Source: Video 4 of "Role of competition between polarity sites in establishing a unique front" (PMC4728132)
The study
The authors ask how cells of the yeast Saccharomyces cerevisiae set up a single polarity site (the 'front', where a bud will grow). They film fluorescent polarity proteins in living cells, alter protein dynamics, and use computational models.

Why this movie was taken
It follows a polarity marker and a septin together in the same cell. The strain (DLY13098) is a diploid lacking RSR1, so polarity sites are not confined to the usual landmark positions; its polarity proteins are otherwise unaltered. Cells were arrested with hydroxyurea, released, and imaged at 30°C by spinning-disk confocal microscopy. Left panel: Bem1-GFP, a scaffold protein marking polarity sites. Right panel: Cdc3-mCherry, a septin; septins form filament structures, including one at the mother-bud neck. Both panels show the same field as inverted maximum-intensity projections, so darker means more signal. Any arrows were added by the authors. The clock is h:min:s, running from 00:00:00 to 00:21:45 over 30 frames (about 45 s apart). No scale bar is stated.

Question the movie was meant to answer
Where and when does each marker concentrate, and how do the two relate in space and time?

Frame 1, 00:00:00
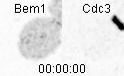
A budding yeast picks one cortical site for its next bud by concentrating the GTPase Cdc42 there. From other work, Bem1 links the Cdc42 activator Cdc24 to PAKs, effectors that bind Cdc42-GTP, so active Cdc42 recruits more of its own activator and a small cluster can amplify itself. Active Cdc42 and its effectors later direct septins such as Cdc3 to assemble at the site, forming a ring that becomes the neck collar and supports cytokinesis. Without Rsr1, Cdc24 is not steered to the usual landmark next to the old division site, so the position must come largely from this self-organising chemistry. The movie asks when and where Bem1 clusters, and whether septins arrive with it, after it or elsewhere.

At the start the cell has no dominant polarity site: Bem1 is spread through the cytoplasm, with only faint specks that could be noise or transient clusters. Cdc3 is packed into one dense bar where the cell meets its partner, as expected for a mother-bud neck collar seen edge-on, and the rest of the cortex lacks a septin structure. A weak Bem1 patch lies near that neck. The cell is therefore probably late in its previous cycle, before or around cytokinesis, and has not yet begun a new front.

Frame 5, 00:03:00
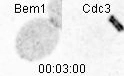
The cell has entered cytokinesis: its septin collar is splitting into two rings, one on each side of the division plane. Cdc3 goes from a solid bar to one notched at its end by 00:00:45, then to two parallel lines with a paler gap by 00:02:15 to 00:03:00. The bar is saturated at first, so a gap could already have been opening unseen; the visible change takes about two minutes. This settles the earlier uncertainty, as the cell began around the start of cytokinesis. In other work, the mitotic exit network triggers this split; septin filaments turn from running along the neck to running around it (PMC8656427), and the space between the rings is where the actomyosin ring contracts and the septum is built.

Bem1 gathers at the same neck, as two spots at 00:02:15 and a short band at 00:03:00. This is probably the known recruitment of polarity proteins to the division site, not a new front. Elsewhere, Bem1 specks do not persist and Cdc3 stays absent, so no bud site has been chosen.

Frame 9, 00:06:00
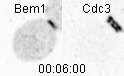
The cell is now deep in cytokinesis, and Bem1 has concentrated strongly at the division plane between the two septin rings. At 00:03:45 Bem1 forms two spots near opposite edges of the neck, as a ring seen edge-on would. It then fills in unevenly across the middle, becoming one dense bar by 00:06:00. That bar is shorter than the Cdc3 rings and lies centred within them. The simplest reading is that Bem1 follows the plasma membrane as it grows inward to partition the cells, so a ring becomes a disc; the contractile ring and septum are unlabelled, so this is inferred.

Cdc3 stays as two rings of nearly constant width, with a patchy gap between them. The septins therefore flank the Bem1 zone without constricting with it. Bem1 here probably marks the division site, since no lasting cluster or new septin structure appears elsewhere on the cortex. Which side of the plane holds Bem1 cannot be resolved.

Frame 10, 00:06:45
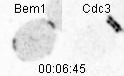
The cell has begun a new front: within one 45-second interval, Bem1 has gathered into a broad cortical patch on the far side of the cell from the neck, where no cluster stood out at 00:06:00. Such a fast rise from a uniform cytoplasmic pool fits positive feedback, with Bem1 bringing Cdc24 to membrane that already holds some active Cdc42. Without Rsr1, a site this far from the old neck is no surprise. The patch has two lobes, which could be two neighbouring clusters about to merge or compete, or one uneven domain; a single frame cannot tell.

Bem1 at the neck has weakened meanwhile. The new patch may be drawing on the same limited pool, or Bem1 may be leaving as cytokinesis ends.

Cdc3 remains in its two old rings, now more cleanly separated, with nothing detectable at the new site. Here, Bem1 clusters before visible septin recruitment.

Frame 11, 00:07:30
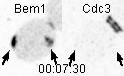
The cell now has two competing fronts. The first Bem1 cluster, opposite the neck, has condensed within 45 seconds from two lobes into one dense cap. Its lobes therefore merged, or one outgrew the other. A second, weaker and more irregular cluster has appeared on the other side of the same cell, near the old neck but separate from it, where no cluster stood out at 00:06:45. It lies slightly inside the cell outline, probably because the projection shows curved cortex partly face-on.

Without Rsr1, positive feedback can apparently amplify more than one chance cluster of active Cdc42. In models and other experiments, such clusters then compete for shared cytoplasmic Bem1 and Cdc24, so the stronger one would be expected to win, but that has yet to be seen here.

Neck Bem1 has faded further, consistent with release after cytokinesis, depletion by the new fronts, or both. Cdc3 keeps its two old rings and has no clear structure at either front, so both clusters formed before detectable septin recruitment.

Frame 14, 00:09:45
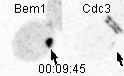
The cell has resolved the competition: within about 90 seconds it goes from two strong fronts to one, and the winner is the later cluster near the old neck. This overturns my expectation that the front ahead at 00:07:30 would win. By 00:08:15 the late cluster has condensed and the two are equal in size. At 00:09:00 both shrink while the cytoplasm darkens slightly: the first halves in area to a small round spot, the later one loses about a quarter. By 00:09:45 the first is gone and the winner has regrown. The loser vanishes in place rather than sliding toward the winner, so the two did not merge.

This fits competition for a shared cytoplasmic pool, in which the front that recruits Bem1-Cdc24 more effectively drains the other. However, the shared dip shows more than a simple transfer between fronts. Negative feedback through inhibitory phosphorylation of Cdc24, which makes polarity clusters fluctuate in other work (PMC8116050), probably weakened both. The saturated display hides which was stronger when the balance tipped.

Neck Bem1 is nearly gone, while Cdc3 keeps its old rings. A faint Cdc3 speck beside the winner at 00:09:45 is at the upper edge of the specks seen elsewhere on the cortex; one at the loser at 00:08:15 lasts a single frame. No septin structure is established at either site while both fronts coexist.

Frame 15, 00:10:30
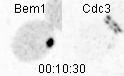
The cell is holding its single front and may be starting to bring septins to it. Bem1 stays in one dense cortical cluster at the winning site, about the same size and not displaced, and no rival returns. A settled front keeping hold of Bem1 fits continued positive feedback, although the saturated display would hide changes in its strength. The last Bem1 spot at the old neck has also gone.

Faint Cdc3 is visible beside this front for a second frame, now as a slightly broader smudge near the edge of the Bem1 zone, with a fainter trace on the opposite side. The 00:09:45 speck alone was doubtful; its recurrence at the same site makes early septin recruitment more plausible, probably through Cdc42 effectors such as Gic1 and Gic2. It is still too weak to call a ring.

The old Cdc3 rings look more broken into spots, perhaps the first sign of disassembly, which could release subunits for reuse.

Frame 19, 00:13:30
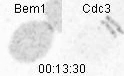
The cell has lost all visible Bem1 from its only front, so my reading of a settled front at 00:10:30 was too strong. Bem1 is still densely clustered at 00:11:15, shrinks to a small, weaker spot by 00:12:00 and is gone by 00:12:45, so dispersal takes at most about 90 seconds. No rival is visible while it collapses, so competition alone cannot easily explain the loss. The cytoplasm darkens slightly, so Bem1 is returning to the shared pool rather than bleaching. Negative feedback, perhaps through Cdc24 phosphorylation, is a likelier cause; alternatively, the cell may not yet have the G1 CDK activity needed to sustain a front. In another cell of this study a sole surviving front also nearly vanishes and then returns in place, so such a loss need not mean the site is abandoned.

Faint Cdc3 lingers at the site to about 00:12:00, then fades with Bem1. If it was early septin recruitment, it did not mature into a ring, and so little septin is unlikely to have caused the collapse.

By 00:13:30 Bem1 makes a weak patch within the old division site, between the two old septin rings, so it is probably residual division-site recruitment. Those rings are paler but still intact, and lie farther apart, probably as mother and daughter separate.

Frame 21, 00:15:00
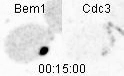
The cell has rebuilt its front where it lost it. Bem1 is absent there at 00:13:30, forms a small spot by 00:14:15 and a dense cluster by 00:15:00, a rise that fits self-amplifying recruitment. The cell turns as it parts from its partner, which moves the site in view; measured from the end of the cell's own old septin ring, the cluster lies at about the same place as before the collapse, to well within its own width. The front is therefore fluctuating in strength rather than moving. No septin was detectable there at 00:13:30, so something other than visible septin, or chance, brought Bem1 back. The cytoplasm pales, as its Bem1 pool is drawn down. The Bem1 patch in the old division site strengthens briefly and then fades, so it was probably division-site Bem1 or a losing rival.

Cdc3 makes a faint smudge at the front by 00:14:15 and clearer spots by 00:15:00. Here septins become visible within about 45 seconds of Bem1, which makes the earlier smudge more likely to have been real recruitment. There is no ring yet.

The cell's own old septin ring swings away from its partner's, hinged at one end, and becomes bent and patchy. The septum is probably being cut open, separating the cells, while old septins start to disassemble and perhaps supply the new site.

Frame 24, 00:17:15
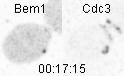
The cell is losing Bem1 from its front for a second time, but the septins there have grown stronger. Bem1 is still dense at 00:15:45, shrinks to a small intense spot by 00:16:30 and leaves only a weak one by 00:17:15. The cytoplasm becomes darker again, so Bem1 is probably returning to the shared pool rather than bleaching. No rival cluster appears, which again favours local negative feedback over competition.

Cdc3 at the site about doubles between 00:15:00 and 00:16:30 and then levels off. It spreads into a band about as wide as the Bem1 zone by 00:15:45, then compacts into a patch with a paler middle and, by 00:17:15, a hook-shaped, incomplete ring overlapping the Bem1 remnant. Unlike the earlier smudge, it outlasts most of the Bem1. In other work, septins gather first as a cloud within the active-Cdc42 zone and inhibit Cdc42 through its GAPs, so Cdc42 activity falls as they build up (PMC3730058). The opposite trends here fit that, but the earlier collapse came with almost no septin, so septins are unlikely to be the only brake.

The old septin rings fade further, consistent with disassembly and possible reuse of their subunits.

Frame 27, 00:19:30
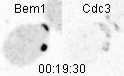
The cell has revived its front at the same site again and started a rival. Bem1 bottoms out as a faint cortical smear at 00:18:00, returns as a small spot by 00:18:45 and surges to a dense cluster by 00:19:30. Bursts near 00:11, 00:15 and now 00:19:30, each separated by a collapse, suggest a polarity circuit that oscillates as delayed negative feedback chases positive feedback. Cdc24 phosphorylation produces such fluctuations in other work (PMC8116050).

A second Bem1 cluster grows about as fast, from faint spots at 00:18:45 to a crescent over the cell's old division site, on the tip beyond the old septin ring. The cytoplasm pales, so both fronts probably draw on one pool and should now compete. The Cdc42 GAP Rga1 opposes polarity within the old division site (PMC7328677), which may handicap this one.

Cdc3 at the first front stays strong through the Bem1 trough at 00:18:00, then loses about 40% by 00:18:45 as Bem1 starts back, and by 00:19:30 forms a pale, hollow outline around the cluster. The old rings change by only a few percent in the same 45 seconds, so bleaching cannot explain that drop. A release of septin-mediated inhibition could have let Bem1 return, but timing alone does not show it. The crescent lies close to old septin remnants, so new recruitment there cannot be judged.

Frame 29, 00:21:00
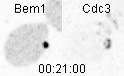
The cell has resolved its second competition, and septins are now building a ring around the surviving front. The rival Bem1 crescent over the old division site collapses within 45 seconds, leaving only a faint trace by 00:20:15, while the other cluster stays dense. The loser disappears in place and the cytoplasm darkens slightly, consistent with its Bem1 returning to the shared pool. Here competition fits better than it did for the earlier collapses without a rival, although negative feedback or inhibition specific to the old division site could have contributed.

Cdc3 at the winner strengthens into a hollow ring by 00:20:15 and a denser, patchy one by 00:21:00, about twice as strong as at 00:19:30 and above its earlier peak, with Bem1 centred in it. In other work, polarised exocytosis opens the septin cloud into a ring, which relieves inhibition of Cdc42 inside it (PMC3730058); a hollow ring around a dense Bem1 cluster fits this, though exocytosis is not labelled. Old septin remnants keep fading, so their subunits may be feeding the new ring.

By 00:21:00 the Bem1 cluster is smaller and juts slightly past the cell outline, perhaps the first sign of bud emergence, or the start of another dip.

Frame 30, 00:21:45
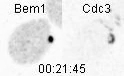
The cell keeps its single front and its septin ring to the end of the movie, so the shrinkage at 00:21:00 did not lead straight into another dip. Bem1 remains one dense cluster of about the same size, with no rival, so positive feedback is still holding it there. Cdc3 forms a clearer hollow ring, heavier on its outward side and thin on the side facing the cell body, so assembly is uneven or the ring is seen obliquely.

Bem1 still juts past the cell outline and now sits slightly outward of the ring's centre, as expected if a bud tip were starting to push through a septin collar. However, the cell has shifted and turned, which could also offset the two markers, and no bud is resolved.

The old septin ring now appears as a faint line ending beside the new one, probably because it has turned edge-on. The new ring is therefore adjacent but distinct. Here Bem1 repeatedly formed, competed and collapsed before septins stabilised around one site; whether that site lasts remains unseen.

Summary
The cell makes a front by self-amplification: known links between Bem1, Cdc24 and active Cdc42 let small clusters grow, and a limited cytoplasmic pool makes them compete. The septin collar split visibly into two rings by about 00:03:00, and Bem1 filled the division plane until about 00:06:00. A front opposite the neck appeared at 00:06:45 and a rival nearer the neck at 00:07:30; both dipped at 00:09:00 and the later one won by 00:09:45. That site then fluctuated rather than moved: it lost its Bem1 by 00:12:45 with no rival visible, regained it by 00:15:00, dipped to a trace at 00:18:00, and surged again by 00:19:30 alongside a crescent over the old division site, which was lost by 00:20:15. The cytoplasm paled with each surge and darkened with each collapse, so Bem1 cycles between cluster and pool. Such cycling suggests delayed negative feedback, as reported through Cdc24 phosphorylation (PMC8116050). Cdc3 at the winning site was a faint smudge at 00:10:30, a hook at 00:17:15 and a patchy ring around Bem1 by 00:21:00–00:21:45. The old rings separated and faded. Bud emergence was not resolved.

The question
The movie answers this partly. Bem1 concentrates first at the division plane, flanked by Cdc3 rings (00:03:00–00:06:45), then in transient cortical clusters. At new sites Bem1 leads: the fronts at 00:06:45–00:07:30 have no clear Cdc3, whereas faint Cdc3 accompanies the winner by 00:09:45–00:10:30. When the same front returns, Cdc3 appears within one frame of Bem1 (00:14:15–00:15:00), keeps rising as Bem1 falls, outlasts its dip (00:17:15–00:18:00), drops by about 40% as Bem1 returns (00:18:45), and then surrounds the renewed cluster as a ring (00:20:15–00:21:45). Septins thus settle at the winner and not at the short-lived loser opposite the neck. In the rdi1Δ cell of this study, where competition is slower, several Bem1 clusters last long enough to gain septins, and the losers' septins fade after their Bem1. One cell, faint Cdc3, saturated Bem1 and 45-second sampling leave the exact lag and causality unresolved.

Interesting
1. The front keeps coming back to one place. From 00:09:45 to 00:21:45 each burst lies about one cluster width from the end of the cell's old septin ring, despite no Rsr1 and although no septin was detectable there at 00:13:30. Remnant Cdc42 effectors, undetected Bem1 or a neck-derived cue could leave a local memory. Moderate confidence in the recurrence, because the cell turns in depth as well; low in the cause. Test: map sites in 3D against a fixed wall label in many cells, with and without septin function.

2. Septins and Bem1 change in opposite directions at the site from 00:15:00 to 00:18:45. This fits reported septin inhibition of Cdc42, relieved when the cloud opens into a ring (PMC3730058), but the first collapse had almost no septin, so another brake must also act. Moderate confidence in the trends, low in the role. Test: compare Bem1 dips and final commitment in a temperature-sensitive septin mutant and in unphosphorylatable Cdc24, and add a Cdc42-GTP reporter.

3. Old rings fade while the new ring assembles. Old subunits may be reused, but bleaching of the old rings or fresh synthesis could contribute. Low confidence. Test: photoconvert tagged Cdc3 in the old ring and look for it in the new one.

